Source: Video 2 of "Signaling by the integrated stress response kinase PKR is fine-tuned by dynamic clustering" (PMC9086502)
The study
PKR is a kinase that detects double-stranded RNA and, once active, triggers the integrated stress response, which lowers protein synthesis. The authors tagged human PKR with a red fluorescent protein and filmed its behaviour in living cells under different activating conditions.

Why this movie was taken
Earlier work by others reported that nuclear double-stranded RNAs can reach PKR during mitosis, when the nuclear envelope is disrupted. This movie follows PKR through cell division, with no synthetic RNA added. The cells are human H4 neuroglioma cells stably expressing mRuby-PKR, with endogenous PKR knocked down by CRISPRi, synchronised by double thymidine block. Single greyscale panel, live spinning-disc confocal; brightness is mRuby-PKR fluorescence. There is no separate marker for DNA or membranes. Images were taken every 5 min; the printed clock runs from 0 to 135 min. Scale bar 10 µm.

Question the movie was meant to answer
Does the distribution of mRuby-PKR within the cell change as the cell goes through division, and if so, how, when and where?

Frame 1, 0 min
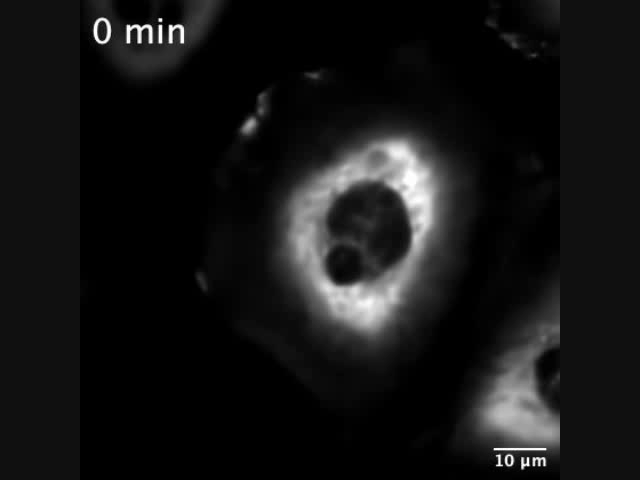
PKR waits in the cytoplasm as a mostly inactive monomer. Its two N-terminal domains bind double-stranded RNA, and binding brings kinase domains together so that they phosphorylate each other and then eIF2α, which lowers translation initiation. The nuclear envelope normally keeps PKR apart from most RNA made in the nucleus. Mitosis removes that barrier, so this unstimulated cell tests whether PKR then meets endogenous nuclear RNA and whether it relocates or clusters as a result.

The central cell is still in interphase, probably G2 given the synchronisation. mRuby-PKR fills the perinuclear cytoplasm and stops sharply at a nucleus about 16 by 20 µm across, so the envelope is still an effective barrier. The nucleus holds only a faint, uneven signal, perhaps a small nuclear pool or out-of-focus cytoplasm. The cell is also still spread, with a thick centre and a thin, dim periphery; it has not rounded up. A round compartment about 7 µm wide beside the nucleus also excludes PKR; it could be a vacuole, a nuclear lobe or a micronucleus, and without a DNA marker I can't tell which. The cytoplasmic signal is mottled, probably because organelles exclude the protein, and I see no distinct PKR clusters. Brightness reports where PKR is, not whether it is active.

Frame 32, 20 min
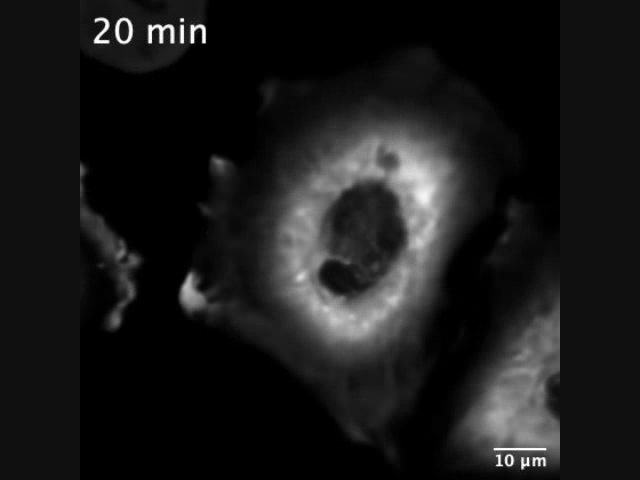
The nuclear barrier still holds at 20 min, so PKR has not yet gained free access to the cell's nuclear RNA. The cytoplasmic pool still ends at the nuclear boundary, and no lasting rise appears inside. The faint, streaky signal within the nucleus varies from one time point to the next, so folds of the envelope or cytoplasm above or below the focal plane explain it better than progressive entry.

One compact PKR-bright spot, about 1.5 µm across and 1.5 times its surroundings, has appeared at 20 min in the cytoplasm near the side compartment. It stands out from the mottling. It could be a small PKR cluster or a local thickening; if a cluster, it formed before nuclear RNA was released.

The cell is remodelling its edge: the upper-left margin has pulled inward, leaving brighter tips that are probably thick ruffles or retracting folds rather than PKR clusters. This could be early loss of adhesion before mitosis or ordinary motility, since the cell remains spread.

The compartment beside the nucleus has deformed from round to bean-shaped, so it is pliable. It stays darker than the nucleus, which slightly favours a fluid-filled vacuole pressed against it, but a nuclear lobe remains possible.

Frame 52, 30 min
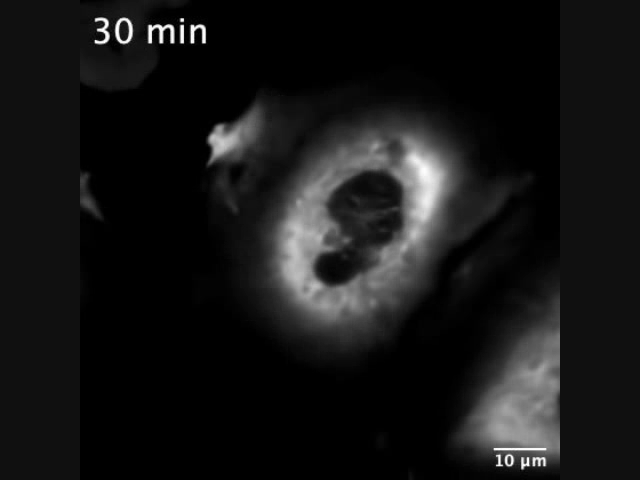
The cell is now pulling in its spread margins, probably as early mitotic rounding, while its nucleus still excludes PKR. The lower tail has withdrawn by 30 min, and the upper-left edge, a broad ruffle at 25 min, has collapsed to a bright tuft, leaving a more compact, oval body. In many adherent cells, focal adhesions disassemble and the actomyosin cortex stiffens around prophase, which would fit this retraction.

The nucleus has become indented and crossed by thin PKR-positive lines, with dark nucleoplasm between them. Diffuse entry would brighten the whole interior, so these are more likely cytoplasm-filled folds of an intact envelope. Dynein pulling on the envelope in prophase can make such folds, but a lobed nucleus or a shift in focus could also explain them.

The side compartment is now nearly matched in darkness by the nucleus and seems joined to it by a dim bridge, which weakens my earlier lean toward a vacuole. A compact cytoplasmic spot close to the 20 min one was still present at 25 min, about 1.4 times its surroundings, but I see none as distinct at 30 min. A small, short-lived PKR cluster before envelope breakdown is therefore possible, though it could have left the plane.

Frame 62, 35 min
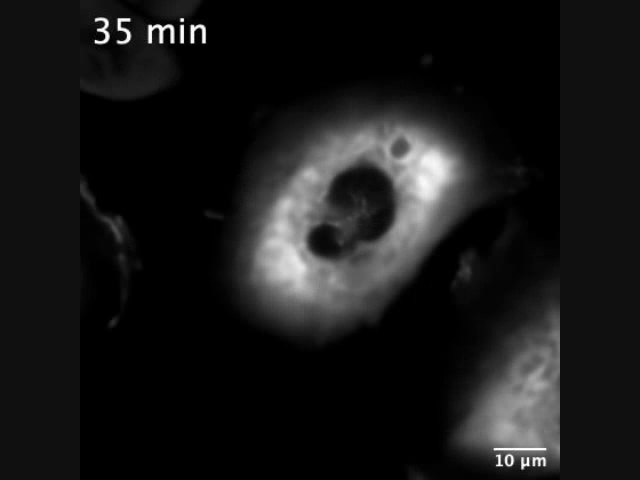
The cell is continuing to round up, and its nuclear barrier still holds, so PKR has not yet mixed with the nuclear contents. The upper-left tuft has withdrawn by 35 min, leaving a short thin strand outside the body that is probably a retraction fibre. This supports mitotic rounding over ordinary motility, though the cell is still oval and keeps a tapered extension on its right.

The nucleus stays dark with a sharp edge. Its internal PKR-positive lines have shortened into a small branched patch near the middle, next to a notch on its left side. That fits cytoplasm in a changing envelope fold, not leakage, which would brighten the whole interior. The side compartment is now as dark as the nucleus and separated from it by a dim cleft, so a nuclear lobe looks more likely, though unproven.

PKR looks brighter in broad patches at opposite ends of the cell. Their soft edges suggest thicker cytoplasm with fewer excluding organelles, not clusters. A smaller, partly dark compartment nearby is probably a vacuole.

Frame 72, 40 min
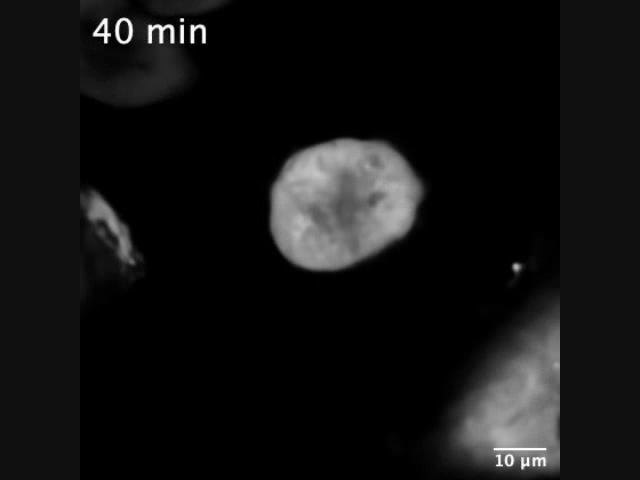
The cell has entered mitosis and its nuclear envelope has broken down, so PKR now mixes with the former nuclear contents. At 35 min PKR stopped at a sharp nuclear boundary. By 40 min that boundary is gone and mRuby-PKR fills the cell fairly evenly. CDK1-driven disassembly of pores and lamina is the known cause.

PKR remains lower in a central band about 16 µm long and 4 µm wide, probably condensed chromosomes gathering into a plate that crowds it out. Only five minutes after an intact nucleus, this is more likely late prometaphase than settled metaphase. The dim patches flanking the band could be spindle poles or unaligned chromosomes.

The side compartment lost its outline along with the nucleus, which strengthens the nuclear-lobe reading. The cell has rounded to about 29 by 25 µm. Despite access to any nuclear double-stranded RNA, PKR shows no clear clusters or chromosome enrichment, though activation without clustering would be invisible here.

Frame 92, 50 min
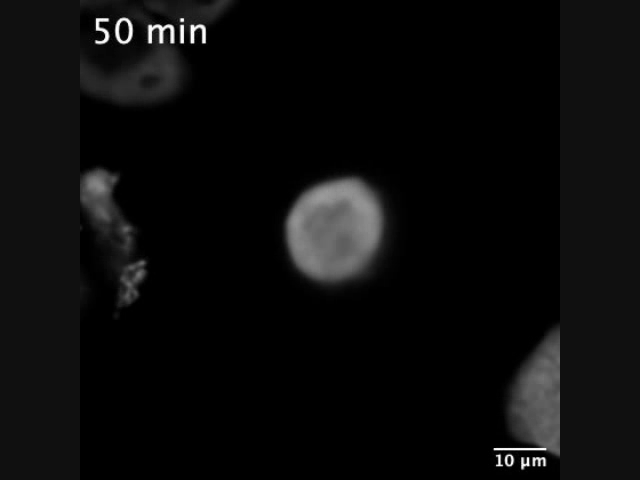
The cell remains in mitosis, still without a nuclear barrier, and PKR shows no clusters. Its cross-section had shrunk sharply by 45 min and is now about 19 by 20 µm. Further cortical rounding into a taller sphere probably contributes, but the soft edge suggests that the plane now cuts nearer a cap, so the shrinkage may overstate the shape change.

The central band was lost at 45 min, leaving only mottling. At 50 min PKR is mildly reduced across an irregular central zone about 12 µm wide, probably condensed chromosomes excluding it. The signal there stays far above that of the interphase nucleus, arguing against a re-formed envelope. Spindle tilt could turn an edge-on plate toward face-on view, though chromosomes still congressing or a focus change could explain it too. Division along the viewing axis is possible, but I see no second daughter or furrow.

A neighbour at the edge of the field probably begins mitosis as well: it was still broad at 45 min and has contracted to a smooth, rounded profile by 50 min. It held a tiny bright PKR dot at 45 min, before rounding, so such dots are not confined to cells after division.

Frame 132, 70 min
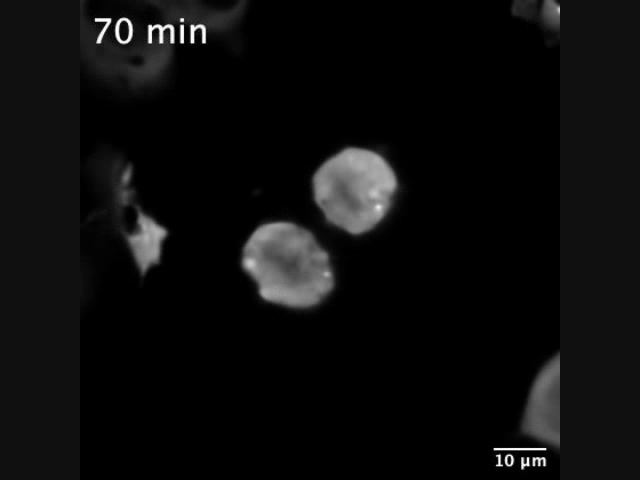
The cell has gone through anaphase and cytokinesis, and several compact bright PKR foci have appeared. Through 60 min mRuby-PKR stayed smooth around a dim central zone, probably chromosomes. By 65 min a furrow, normally driven by a RhoA-controlled actomyosin ring, had pinched the elongated cell. By 70 min two rounded daughters about 16 to 17 µm across are separated in this plane, though a thin midbody bridge could remain unseen. This in-plane division rules out my suggestion of division along the viewing axis; any face-on plate must have reoriented.

One focus lay near the outer edge of the lower daughter at 65 min; both daughters have several at 70 min, mostly peripheral. The brightest are about 1.6 times their surroundings. The lone spot of 20 to 25 min was similarly compact, so what is new is several foci at once in both daughters, after a mitotic period with none in this plane. PKR assembling on endogenous double-stranded RNA is possible, about 25 min after mixing began, but cortical blebs or membrane folds could also look bright. Each daughter's dim centre probably holds segregated chromatin; its soft edge leaves envelope re-formation undecided.

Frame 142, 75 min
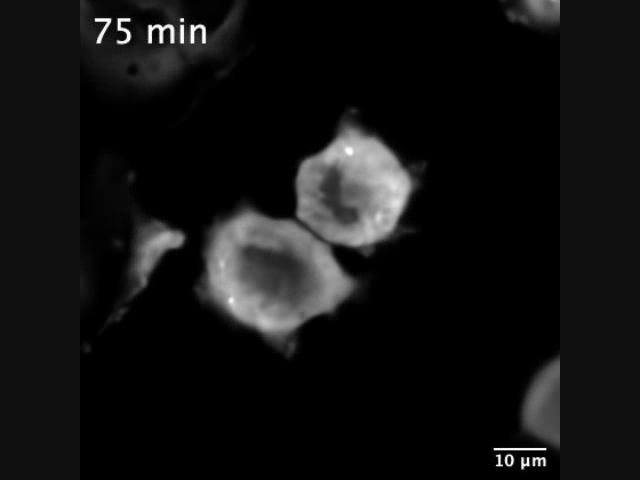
The daughters are re-entering interphase: both are re-spreading, and PKR is being separated from chromatin again. Each cell body has widened from about 16 to 22 µm or more, with thin protrusions around its margins, and the sisters now abut along a narrow cleft. Renewed adhesion and actin-driven protrusion probably drive this, though a plane closer to the substrate could exaggerate the growth.

The dim centres have become darker and better defined: a curved zone about 11 µm long in the upper daughter, and a broader one with a soft lower edge in the other. Telophase envelope assembly around chromatin would exclude mRuby-PKR, which at roughly 90 kDa is too large to diffuse freely through pores. Compact chromatin alone could contribute.

Compact PKR foci, the brightest about 1 µm across, persist in both daughters. They now lie within the cytoplasm, outside the dark zones, which weakens the bleb explanation and favours true PKR clusters. Five-minute sampling cannot show whether these are the same foci as at 70 min, nor whether their PKR is active.

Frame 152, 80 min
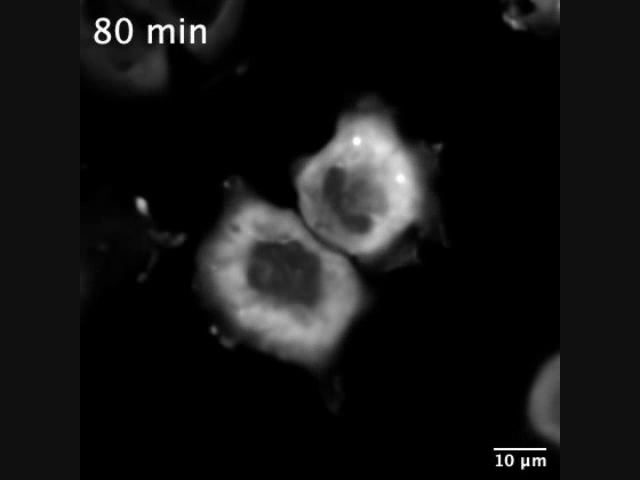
The daughters are rebuilding their nuclear barriers, so PKR is once again largely confined to the cytoplasm. In the lower daughter, the soft-edged dim zone has become a sharply bounded, evenly dark nucleus about 14 by 12 µm. An area this large and uniform fits a sealed envelope around decondensing chromatin better than exclusion by compact chromosomes alone, though a change of focal plane may sharpen it. The upper daughter's nucleus is a smoother dark C around a region of intermediate signal, probably a cup-shaped young nucleus overlapping cytoplasm.

Foci now differ between sisters. The upper daughter keeps two bright, round cytoplasmic foci about 1 to 1.5 µm across; one matches the position of the 75 min focus, so PKR clusters probably last at least 5 min. The lower daughter's body shows no clear foci; they may have dissolved or left the plane. Bright dots beyond its main body could be protrusion tips. Both daughters keep spreading.

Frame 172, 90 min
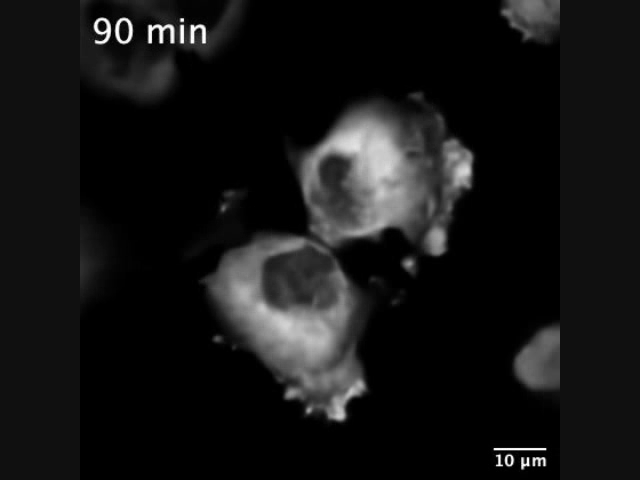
The daughters are polarising and migrating apart as the upper daughter loses its PKR foci. At 85 min its brighter focus was still there, within about 2 µm of its 80 min position and as strong against its surroundings, so this cluster probably lasted at least 10 min, from 75 min. The second had become a weaker, elongated spot or been replaced by one. By 90 min I see none in either cell body. Clusters may have disassembled as their RNA was released, degraded or masked, but drifting out of the plane is also possible. If they did dissolve, visible clustering lasted only about 20 to 25 min from 65 min. Loss of foci does not show that PKR signalling has ended.

Ruffling fronts, probably driven by Rac and Arp2/3, have grown on the sides facing away from the sister. Bright lumps there are probably thick membrane folds, not PKR clusters. The long cleft has opened, leaving contact near one point.

The lower nucleus, now about 15 by 12 µm, still sharply excludes PKR, supporting a sealed envelope. The upper nucleus shows a dark lobe joined to a dimmer zone, still consistent with a lobed nucleus partly overlapped by cytoplasm.

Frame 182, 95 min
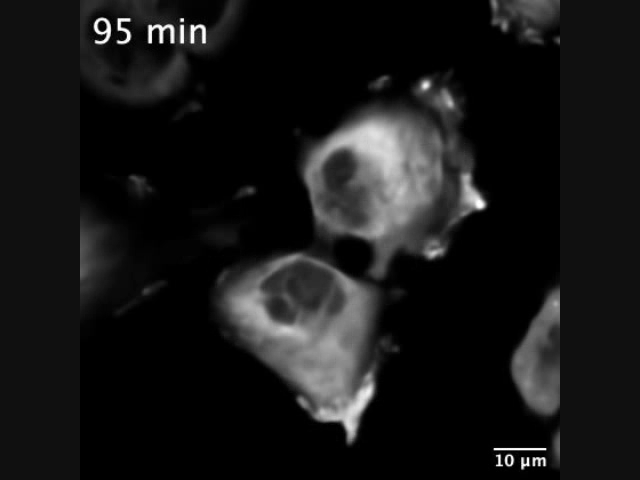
The daughters keep PKR out of their nuclei while the lower nucleus shows itself to be lobed. Thin PKR-positive lines, only hinted at by 90 min, now divide it into several equally dark compartments, including a rounded one about 5 to 6 µm wide. Entry through a leaky envelope would brighten the interior, so these are probably cytoplasm-filled folds or clefts between sealed lobes. The nucleus could have re-formed around incompletely merged chromosome groups, or be folding as the cell spreads; separate micronuclei can't be excluded without a DNA marker. The upper nucleus likewise keeps a round dark lobe beside a dimmer zone.

I again see no clear PKR foci in either cell body, so their absence now spans two time points, making a brief focus shift less likely, though not excluded. The bright signal is in peripheral ruffles and tips.

The lower cell has drawn out into a taut wedge behind its protruding front. A faint connection and a short process flank the gap between sisters; neither can be identified as the midbody.

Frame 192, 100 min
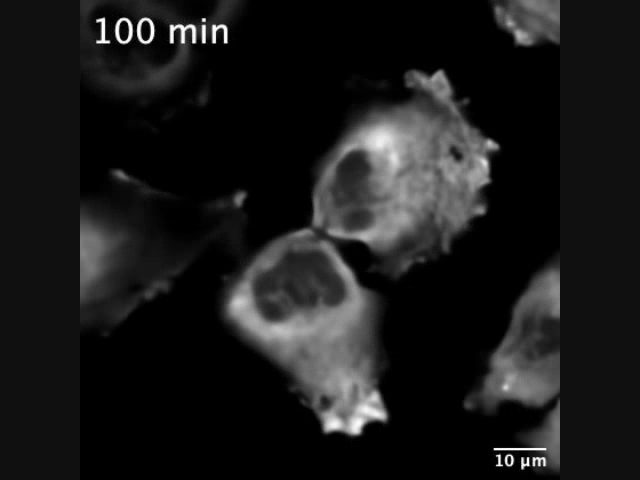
The daughters are spreading further while their nuclei continue to exclude PKR. In the lower daughter, the PKR-positive lines that split the nucleus at 95 min have shortened into notches and faint internal streaks, leaving one broad dark compartment about 18 by 14 µm, up from about 16 by 12 µm. This favours a single lobed nucleus with shallow clefts over separate micronuclei. Nuclear import and membrane addition normally expand a young nucleus, but flattening or a focus shift could also enlarge this section. The upper daughter's dim zone has resolved into a long dark lobe and a smaller one, about 6 by 4 µm, which may be joined outside the plane.

Neither daughter's body shows clear PKR foci, but a neighbour at the edge of the field now does. That cell rounded at 50 min, was small and smooth at 90 min, and re-spread around a PKR-excluding nucleus at 95 min. It has probably just divided, though the division lay outside the field. It showed a bright dot at 95 min and has a focus about 1.5 µm across at 100 min, nearly twice its surroundings, with a fainter spot beside it. This resembles the foci in the filmed daughters soon after division.

The upper daughter's ruffled front has become a broad, mottled sheet, probably an actin-driven lamella. The sisters now taper toward one contact, possibly the midbody site.

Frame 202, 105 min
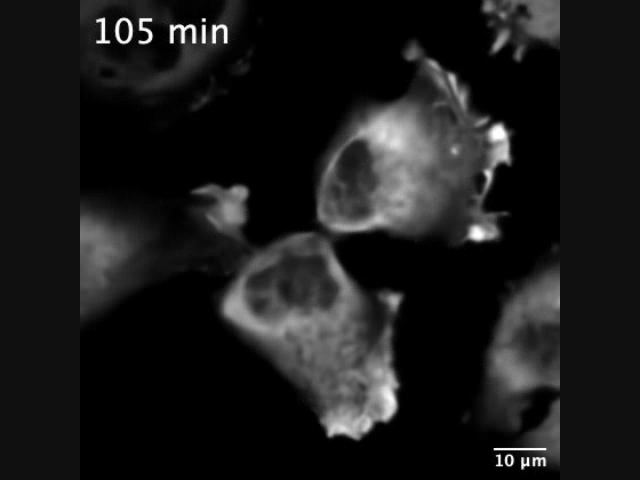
Both daughters keep spreading behind intact nuclear barriers, and PKR stays cytoplasmic. In the upper daughter, the long and small dark lobes of 100 min now form one oval nucleus about 16 by 9 µm, supporting joined lobes over a separate micronucleus. Its interior is mottled by faint PKR-positive streaks, as is the lower daughter's still-notched nucleus. These are probably shallow envelope folds or overlapping cytoplasm, since neither nucleus has filled with PKR.

The upper daughter's mottled front is now a dim sheet edged by bright ridges and lumps. A thin lamella holds little cytoplasm, so less PKR per area is expected there, while folded ruffles stack more of it. The lower daughter has extended a similar thin flap along its side. The sisters' contact has faded to a narrow dim gap, so any remaining bridge is unresolved.

One spot under 2 µm wide sits in the upper lamella. It could be a small PKR cluster, but a ruffle or vesicle is as likely, and no other clear foci appear.

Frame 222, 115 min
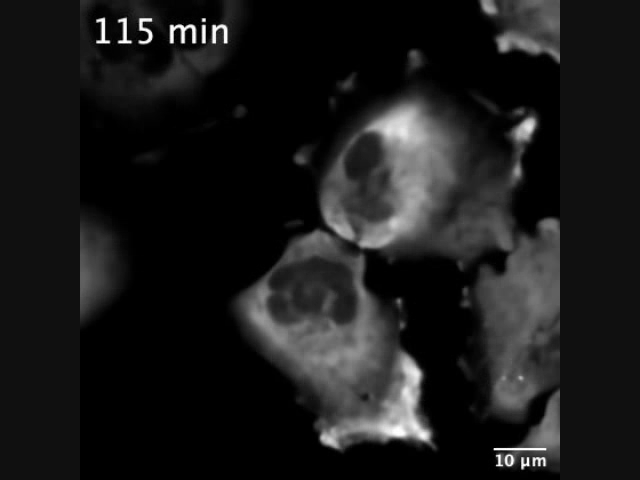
Both daughters keep their nuclear barriers while their young nuclei stay lobed, so PKR remains cytoplasmic. The lower nucleus, about 17 by 13 µm, is now a sharply bounded dark kidney with PKR-positive intrusions from its concave side. Their continuity with the cytoplasm supports deep envelope clefts over leakage. The upper nucleus again shows a rounded, darker lobe joined to a mottled one, so the single oval of 105 min was only one section through a lobed shape.

The lower daughter's scalloped front consolidated into a broad, bright ruffled band with a concave edge, probably stacked actin-rich membrane. The upper daughter's front ruffle brightened by 110 min, then largely flattened or left the plane.

Neither daughter's body shows clear PKR foci; the upper lamella spot was gone by 110 min. The neighbour that probably divided shortly before 95 min shows two dots, about 3 to 4.5 µm apart, at 110 and 115 min, after its brighter focus at 100 min and none clear at 105 min. They could be PKR clusters, which would fit clustering soon after division, or centrosomes or vesicles. Its section changes between time points, so I can't tell whether they are new or returned to the plane.

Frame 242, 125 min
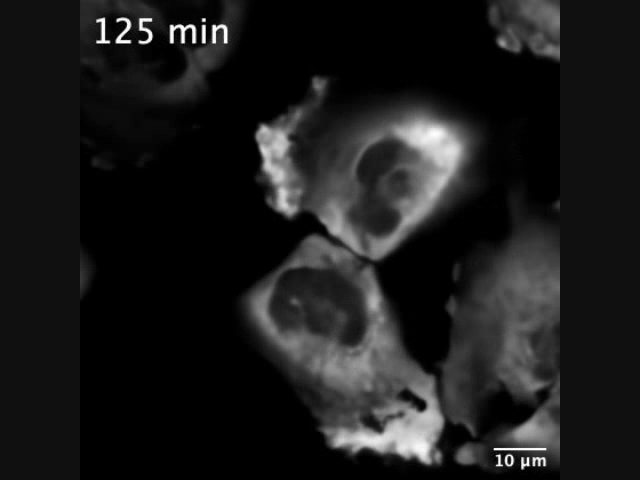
The upper daughter has reversed its polarity while both nuclei continue to exclude PKR. Its former lamella and ruffles, facing away from the lower sister, had mostly withdrawn by 120 min, as ruffles appeared on the opposite side. By 125 min these form one bright ruffled front, and thick, PKR-rich cytoplasm fills the new rear. Rac-driven actin assembly at the new front and RhoA-myosin contraction at the rear probably produce this switch, which is common in migrating cells without a stable cue.

The lower nucleus is now about 19 by 15 µm, and its clefts have shrunk to small PKR-positive spots, most clearly one about 1 µm wide. Because the spots lie where the clefts were, they are more likely remnants of envelope folds than nuclear PKR clusters. The upper nucleus stays lobed, partly encircling a small ringed compartment.

The lower daughter's front has irregular dark gaps, probably between ruffles. Tiny cytoplasmic dots beside its nucleus could be vesicles; neither daughter shows convincing PKR foci like those after division.

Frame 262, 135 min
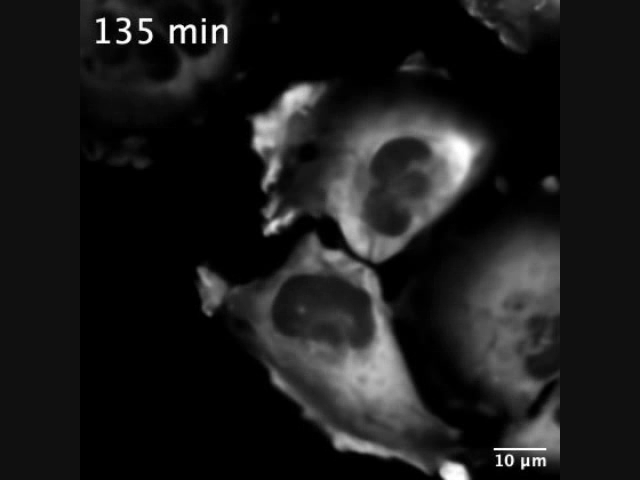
The daughters end the movie in interphase with PKR again cytoplasmic and without the foci seen after division. PKR's distribution therefore changed in steps: excluded from the nucleus, mixed through the mitotic cell from 40 min, clustered in several foci from about 65 to 85 min, then cytoplasmic again. Clustering followed mixing by about 25 min, consistent with endogenous nuclear RNA reaching PKR. A similar spot at 20 to 25 min, before envelope breakdown, shows that mixing may not be required for every focus. Neither RNA nor PKR activity is visible.

The upper nucleus's ringed compartment has darkened to nearly match its neighbours, so it is probably another nuclear lobe. The lower nucleus has a cleaner outline, about 19 by 14 µm, but its small PKR-positive spot persists. A fold remnant remains likely; PKR retained in a nucleolus is another possibility, since nuclear PKR is known to concentrate there [PMC3509664], and a nuclear cluster can't be excluded.

By 130 min the lower daughter's broad front had narrowed into a side ruffle and a new left protrusion had appeared, while the adjacent neighbour's edge withdrew. Contact-induced repulsion is possible, but the neighbour's margin may have lifted or withdrawn independently. The upper daughter's front has widened into a thin lamella rimmed by ruffles.

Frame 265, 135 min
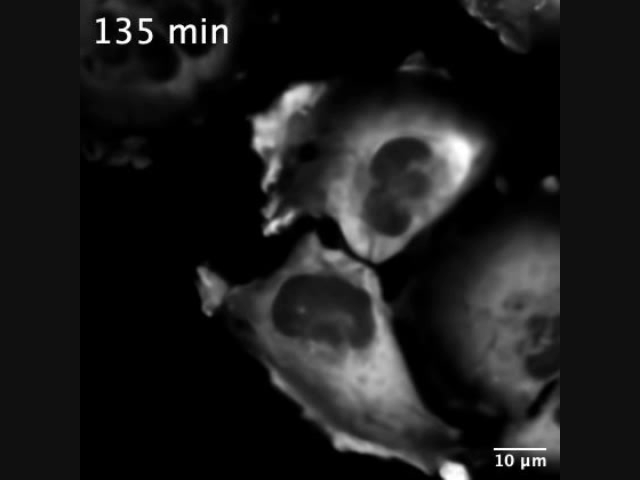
The daughters show no new behaviour here: the clock still reads 135 min and every cell edge, nuclear lobe and ruffle is unchanged, so this is almost certainly the same time point held on screen. The match therefore says nothing about stability. In particular, the small PKR-positive spot in the lower nucleus gains no support as either a lasting fold or a nuclear cluster.

The final state stands as described: both sisters keep mRuby-PKR in the cytoplasm around dark, lobed nuclei, with no foci like those seen after division. The link from division to brief clustering rests on timing in one cell followed throughout and a neighbour seen only in part, and the spot at 20 to 25 min counts against envelope breakdown as the sole trigger. Testing whether endogenous double-stranded RNA drives clustering would need an RNA-binding-deficient PKR, and testing whether those clusters signal would need a readout of phosphorylated PKR or eIF2α.

